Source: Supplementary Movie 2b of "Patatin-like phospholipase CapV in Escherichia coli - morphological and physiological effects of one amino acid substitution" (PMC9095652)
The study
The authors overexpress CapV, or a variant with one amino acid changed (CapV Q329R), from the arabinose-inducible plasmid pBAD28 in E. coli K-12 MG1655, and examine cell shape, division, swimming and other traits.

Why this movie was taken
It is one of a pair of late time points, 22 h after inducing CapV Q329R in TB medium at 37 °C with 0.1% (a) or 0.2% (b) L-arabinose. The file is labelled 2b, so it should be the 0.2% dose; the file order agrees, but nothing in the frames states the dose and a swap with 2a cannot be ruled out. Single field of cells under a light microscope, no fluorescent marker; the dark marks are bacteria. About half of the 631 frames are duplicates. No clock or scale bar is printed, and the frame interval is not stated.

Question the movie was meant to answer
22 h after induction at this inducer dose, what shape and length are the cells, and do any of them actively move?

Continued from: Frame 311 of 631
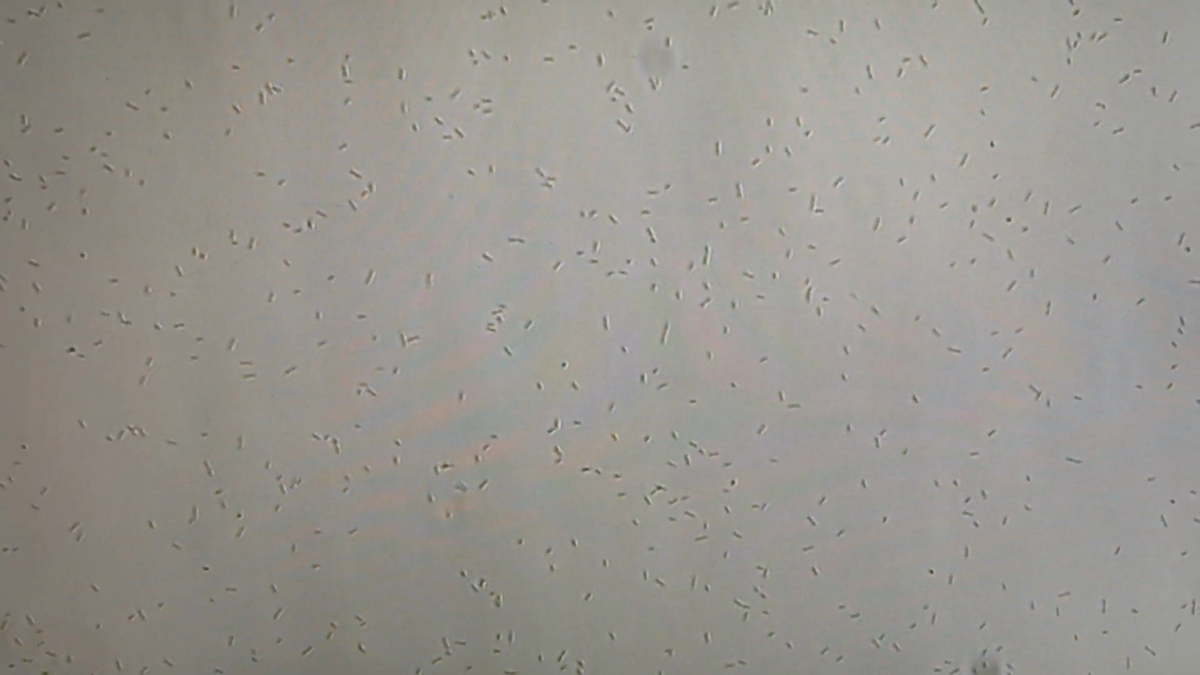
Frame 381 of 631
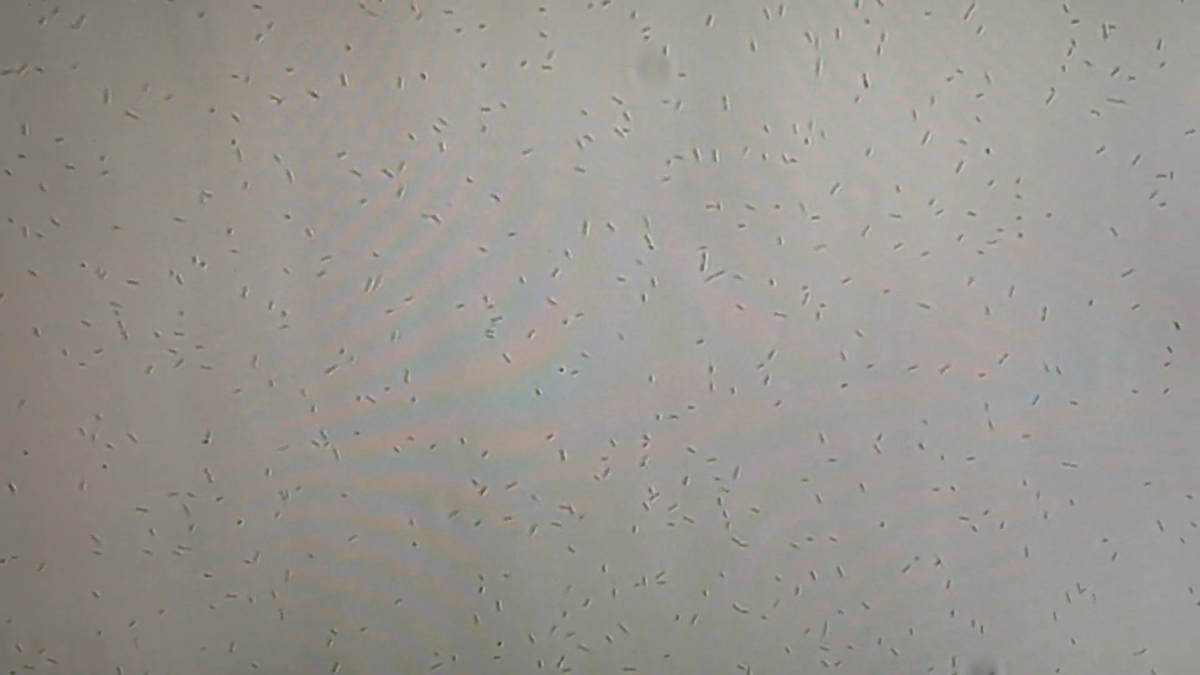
The double-length cell works free and swims on. It pivots with little progress at first, then moves nearly three of its own lengths along its axis, ending beside a long rod that stays put. Release from weak surface contact fits this stop-and-go course better than a permanent tether, and the cell still does not separate into two.

Its own flagella are the likely motor. Free single rods around it and around the fixed dot-like cell cross in every direction, each at a steady pace roughly along its own axis, with no net movement between them, so no local current is carrying or aligning them. Where a few neighbours briefly head the same way, chance is enough to explain it.

Below the centre, rods briefly line up in a chain that then breaks up, and a curved row lower right also consists of discrete cells. Neither is a filament, so the population remains short and divided.

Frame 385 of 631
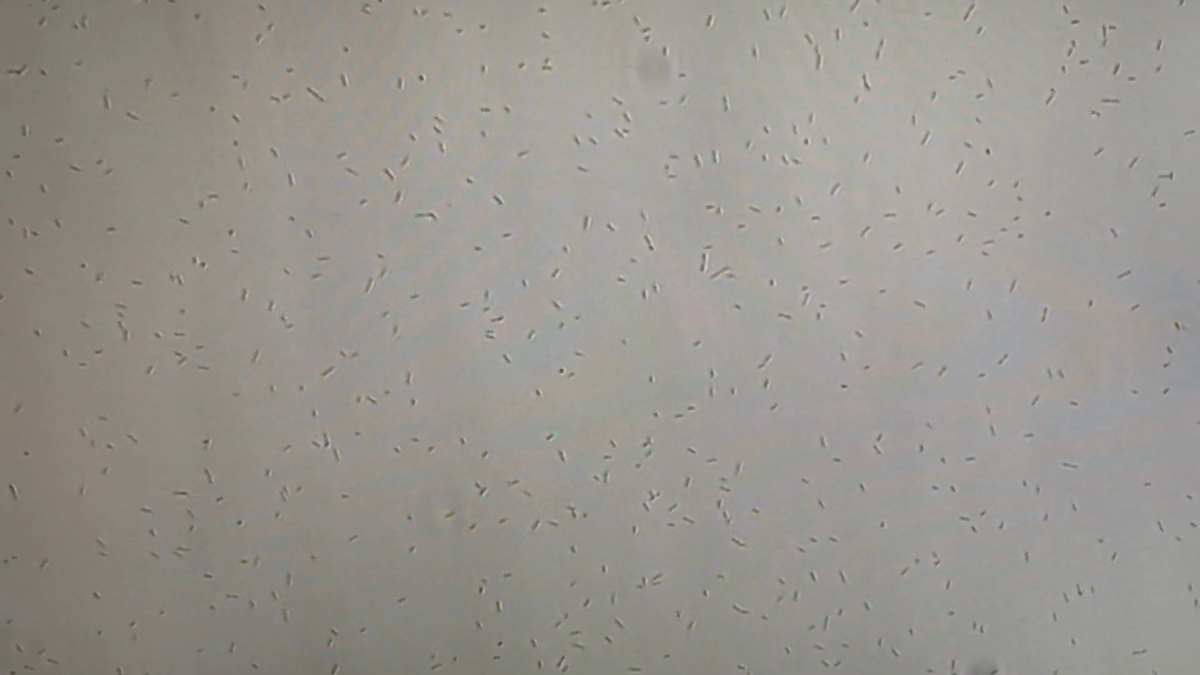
The interval is so brief that swimmers advance only about half a body length, but they keep their usual pace. The double-length cell does not stop at the long upright rod: it slides a further fifth of its own length along its axis past the lower end of that rod, while a free single rod closes in and touches its far end. Contact with the upright rod has therefore not trapped it.

New contacts also form elsewhere. Just above the fixed dot-like cell, a near-upright rod shifts down until it lies beside an almost stationary neighbour. To the upper left, a close pair draws out into a bent double-length shape, and near the top, separate rods gather into a C-shaped group. These are further encounter shapes, not cells held by an unfinished septum.

The moving rods do not share one direction, as expected of independent swimmers. No filament or division appears.

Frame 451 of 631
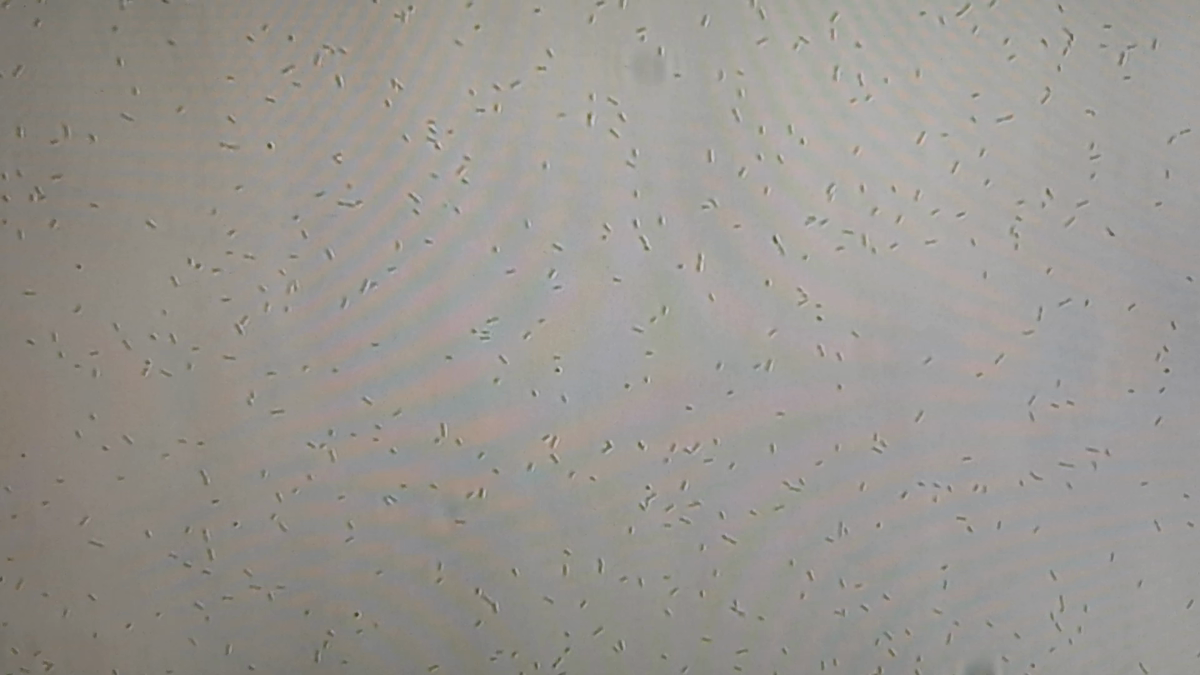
Free cells continue to exchange places around a stable attached set. The double-length cell slides clear of the long upright rod, which stays put, and keeps going along its own axis for nearly three of its own lengths, away to the right. There it slows, stops and begins to pivot. A second stop followed by turning on the spot, far from the first, fits a swimmer that sticks to the glass from time to time; it still has not separated into two.

Other contacts also prove short-lived. A rod beside the fixed dot-like cell soon leaves, and the C-shaped group near the top has dispersed. Farther down, one rod stays in place for much of the interval before others gather around it. By contrast, the close pair to the left of the dot-like cell keeps its spacing, so both of its cells are probably stuck.

Nearly half the cells are swimming, as before, in many directions; any movement they share is at most about a fifth of their own pace. The long upright rod neither lengthens visibly nor divides, and no filament appears.

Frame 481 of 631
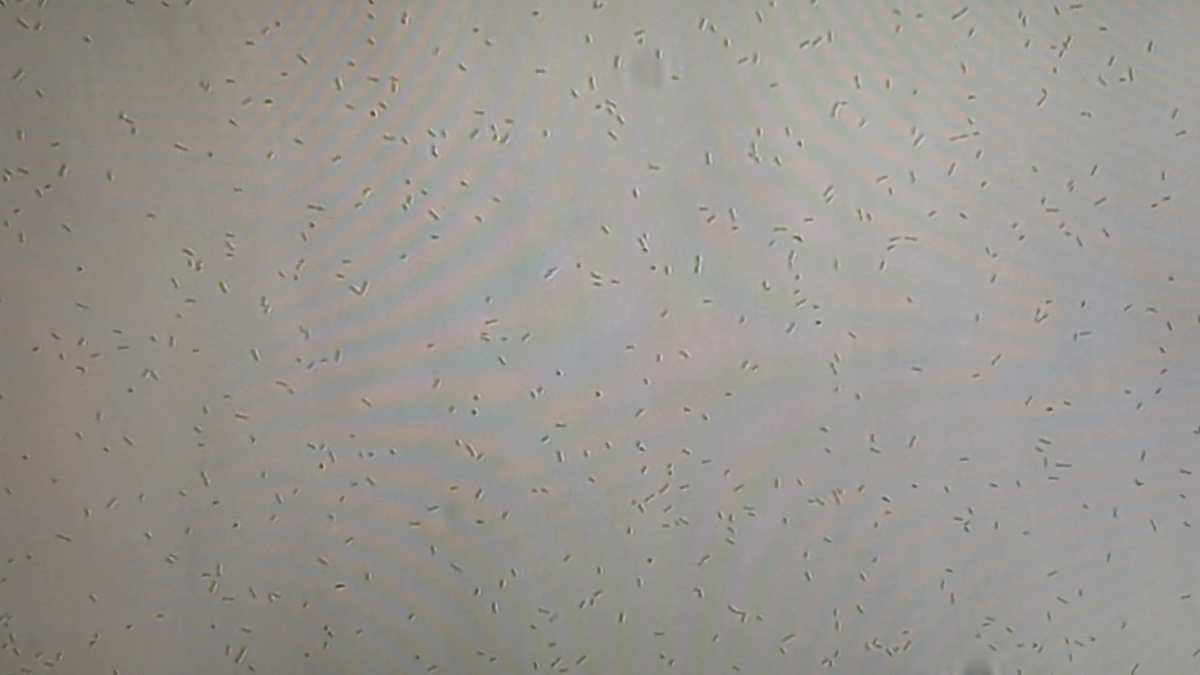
Steady swimming continues and produces another false "long cell". Above the fixed dot-like cell, a rod moves in nearly even steps, about two to three body lengths roughly along its axis, and meets a rod that barely shifts. Together they end as a double-length shape, made by contact or overlap rather than by blocked septation. A neighbouring rod moves obliquely the same general way, but cells around them head elsewhere, so coincidence rather than a current is the likely reason.

A second dot-like cell, near the fixed one, moves steadily the opposite way, about three body lengths at somewhat less than the usual pace. Slow swimming is the likely cause. It keeps its dot shape throughout, so not every dot is a rod passing briefly through a tilt; this one may be genuinely short or stay on end.

The true double-length cell, beyond the long upright rod, pivots almost on the spot, as if still held near one point. The long upright rod, the bent pair beside it and the stacked pair left of the fixed dot remain attached. No filament or completed division appears.

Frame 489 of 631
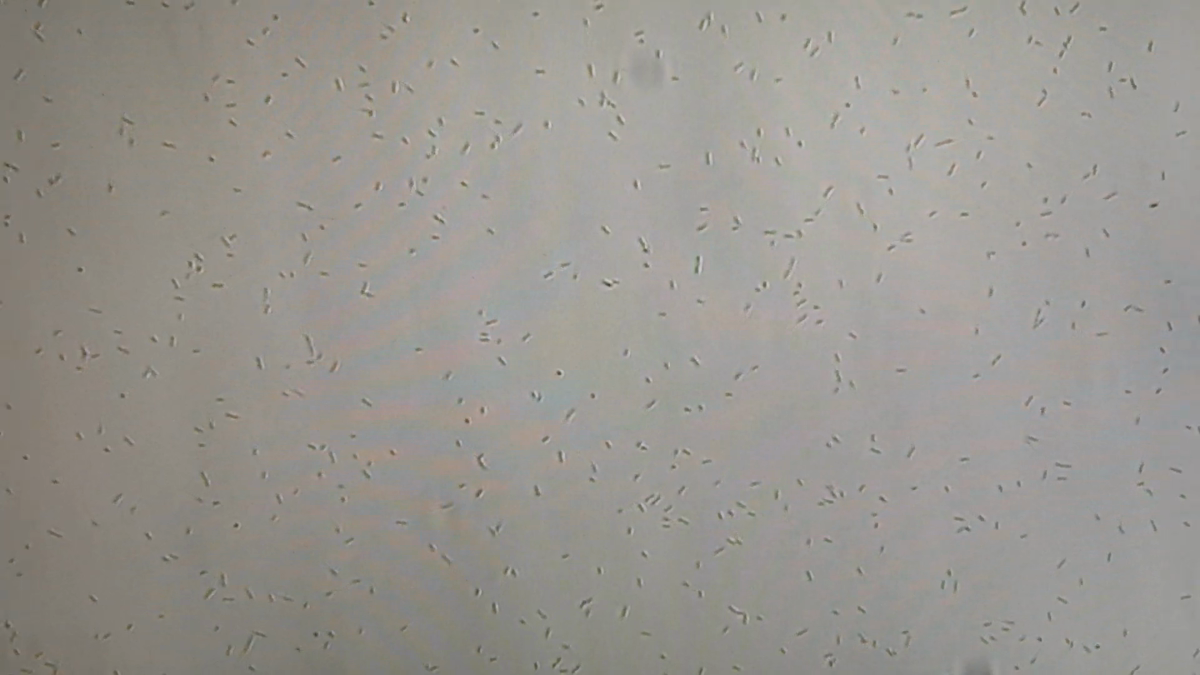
Several free cells are swimming, because close neighbours travel steadily in different directions, which one local current cannot explain. Left of and below the fixed dot-like cell, a rod moves up and to the right while a second rod and a dot-like cell beside it head down, the dot almost opposite to the first rod. Each covers about a body length or more in near-even steps. Beneath the fixed dot, another rod advances while turning, so its run is gently curved rather than straight.

The double-length shape above the fixed dot opens into two separate rods with a gap between them, so it was indeed contact or overlap. Its rightward neighbour meets a stationary rod, and the middle cell of a row of three slides against the end one, so new false "long cells" form as others break up.

The second dot-like cell still moves slowly, and the long upright rod stays attached. No filament or clear division appears.

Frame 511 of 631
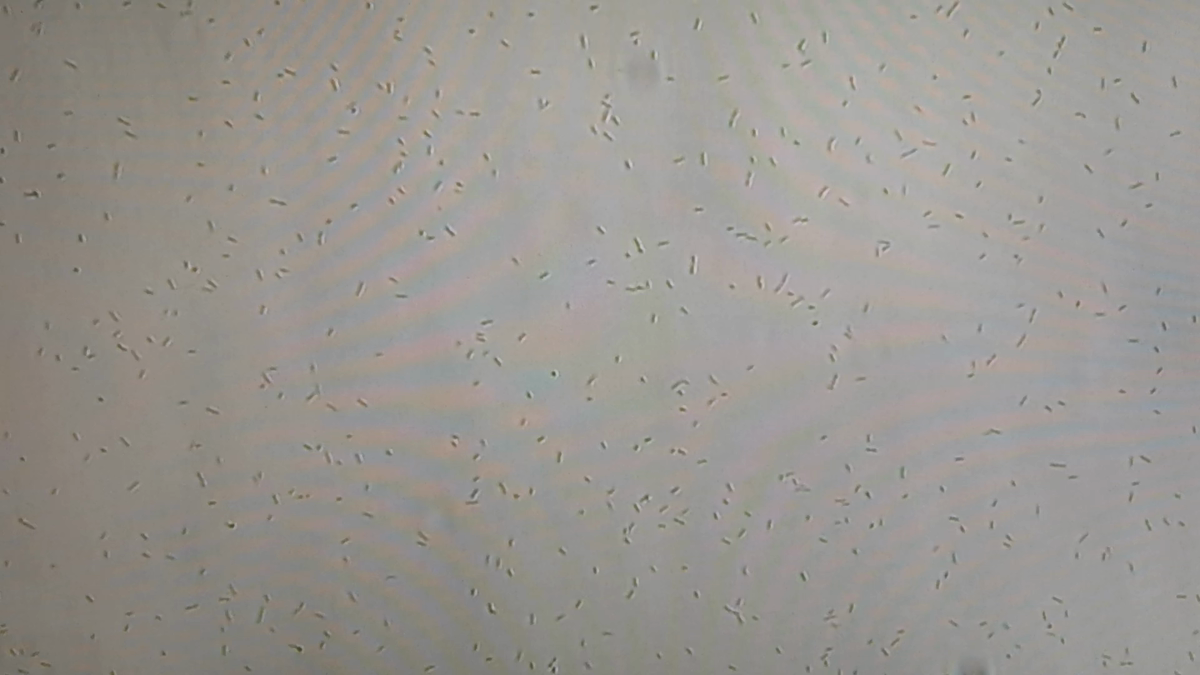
Motile cells keep leaving attached ones, and the clearest paths again show swimming rather than a shared current. Above the fixed dot-like cell, a near-collinear pair comes apart: one rod stays, while the other moves about three body lengths away, roughly along its own axis. Below the fixed dot, a second rod advances about four body lengths in even steps, nearly in line with its axis, and passes to the right of the dot. To the left, the dot-like cell that was heading down keeps going and so does its partner, nearly opposite to that rod. Steady thrust from flagella explains the aligned runs, and neighbours heading opposite ways at a similar pace leave little room for local flow.

Right of the fixed dot, separate rods gather into an arch, another grouping made by encounter. The long upright rod stays attached and does not visibly lengthen. Beyond it, the double-length cell leaves its pivoting place and starts to travel again, back toward the centre side. No filament or clear division appears, so the short-cell, mixed-motility picture holds.

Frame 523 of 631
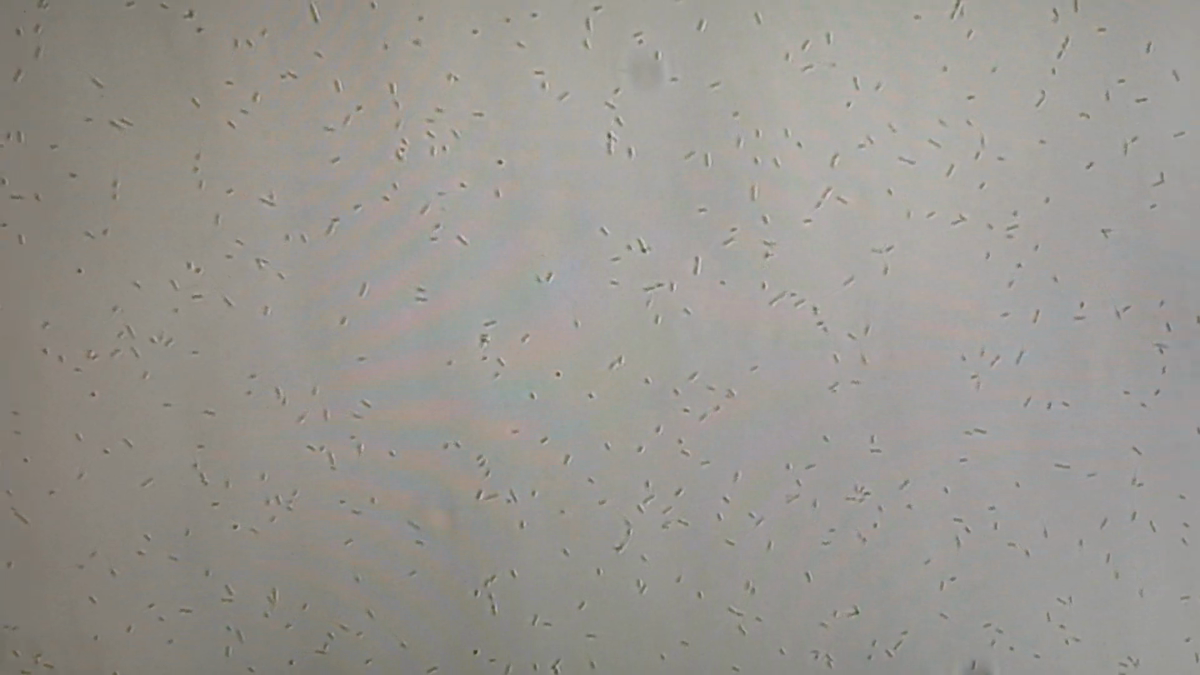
Two free rods near the fixed dot-like cell swim in steady steps along their own axes until each meets an attached cell. Above the dot, one advances about two body lengths down and to the right and ends as a V against a rod that stays put. Just right of the dot, another leaves a stationary cell it had been touching and travels up and to the right, slowing before it draws alongside another, slower rod as a staggered pair. Each moves along its own axis, and swimmers around them head in every direction, so a shared rightward current is not needed.

The arch right of the dot opens into separate rods, which confirms that it was an encounter, while rods left of the dot draw into a tighter cluster. Close approach or contact thus keeps making and unmaking long-looking shapes without any septum. The long upright rod stays attached and unchanged in length, and no filament or clear division appears.

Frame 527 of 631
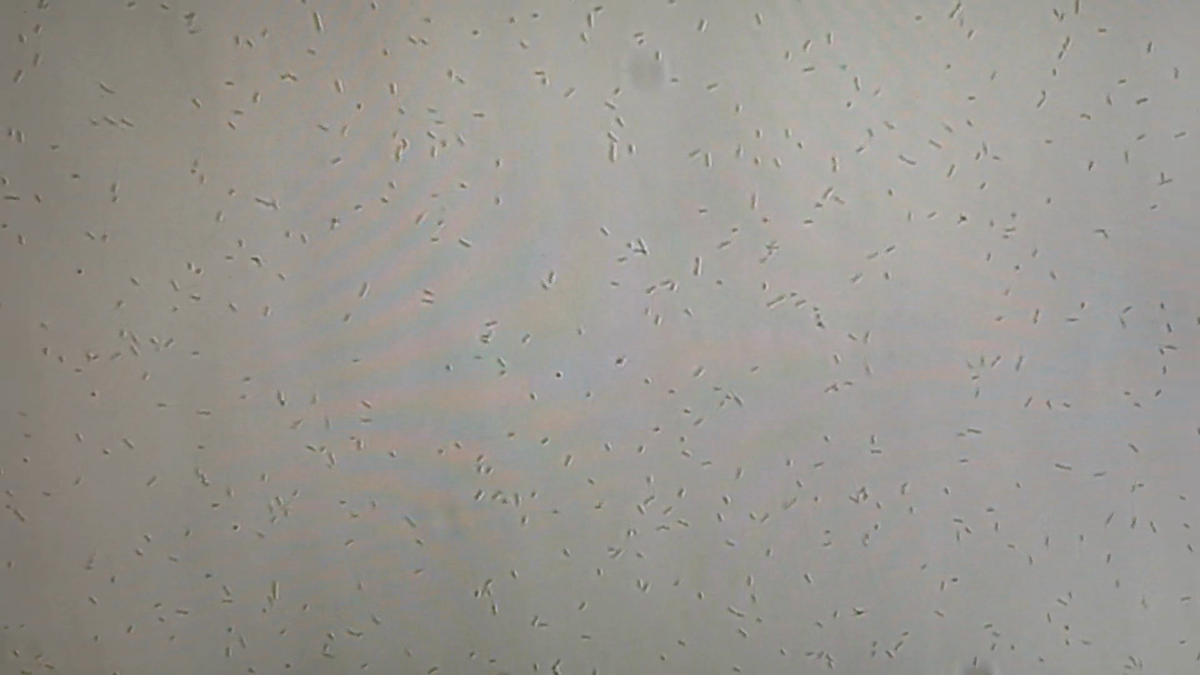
Short encounters continue around the attached cells. The interval is brief, so swimmers move only about half a body length, at their usual pace. Right of the fixed dot-like cell, the staggered pair closes into one compact dark mark, probably because the arriving rod slides over or under its neighbour; two short cells can thus look like one. Above and left of the dot, a second rod swings in behind its partner, making another false double-length cell by contact. The V above opens wider, as expected of two rods pivoting past each other.

A side-by-side pair farther left moves to the right together, each rod pointing along the path and keeping the ordinary swimming pace. They are probably two swimmers on nearly parallel courses rather than cells carried by drift. Higher up, a dark dot is replaced in place by a short rod, probably an upright cell tipping over, though a change of depth could look similar. The long upright rod is unchanged, and no filament or division appears.

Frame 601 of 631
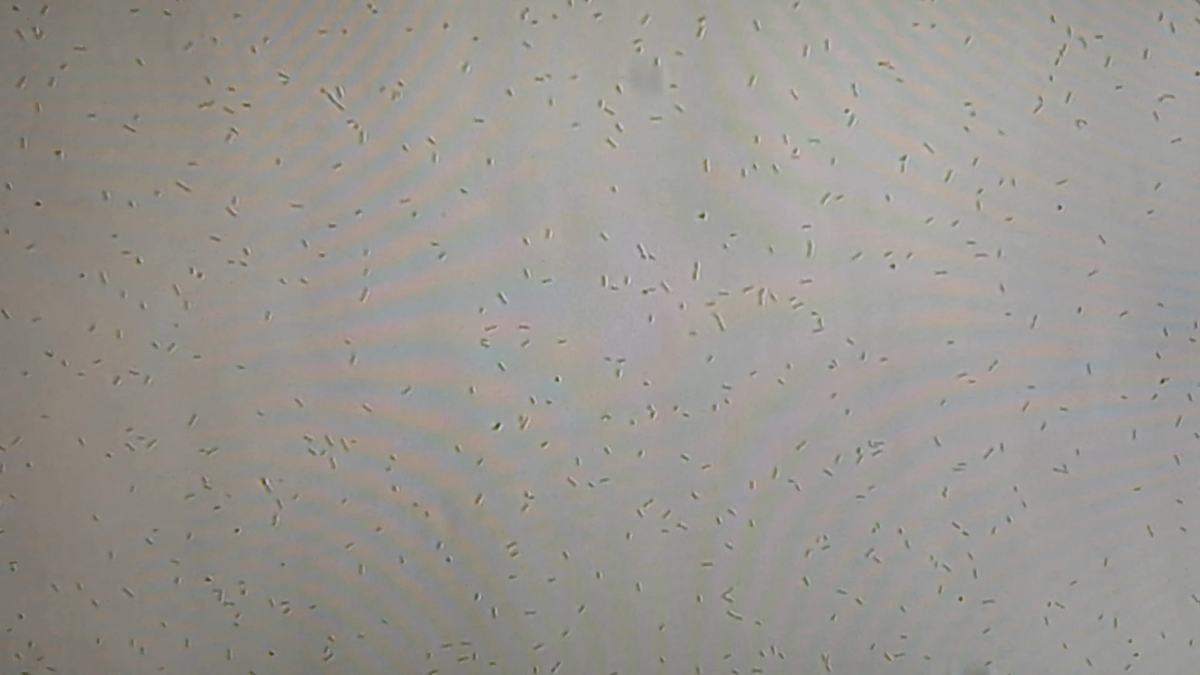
Free cells keep meeting and leaving attached ones, so the population has not settled. A little under half of the followed cells are still swimming, up to about ten body lengths each over this longer interval, in all directions and along their own axes. Encounters again make and unmake long-looking shapes. The compact mark right of the fixed dot-like cell opens into two rods, one staying near the original place, as expected if they were overlapping. Left of the dot, two loosely angled rods join briefly into a curved, double-length shape, then come apart. Contact explains that reversal better than an unfinished septum.

A dot-like cell slides slowly leftward beneath the fixed dot, slowing once it is underneath; weak swimming or drag near the glass could explain it. It stays dot-like while I can follow it, again suggesting that some dots are short or remain on end.

The true double-length cell travels back toward the long upright rod, pauses briefly while it turns, then moves up to lie just below and to the right of it, still undivided. The upright rod and the stacked pair left of the fixed dot stay attached. The upright rod does not visibly lengthen, and I see no filament or clear division.

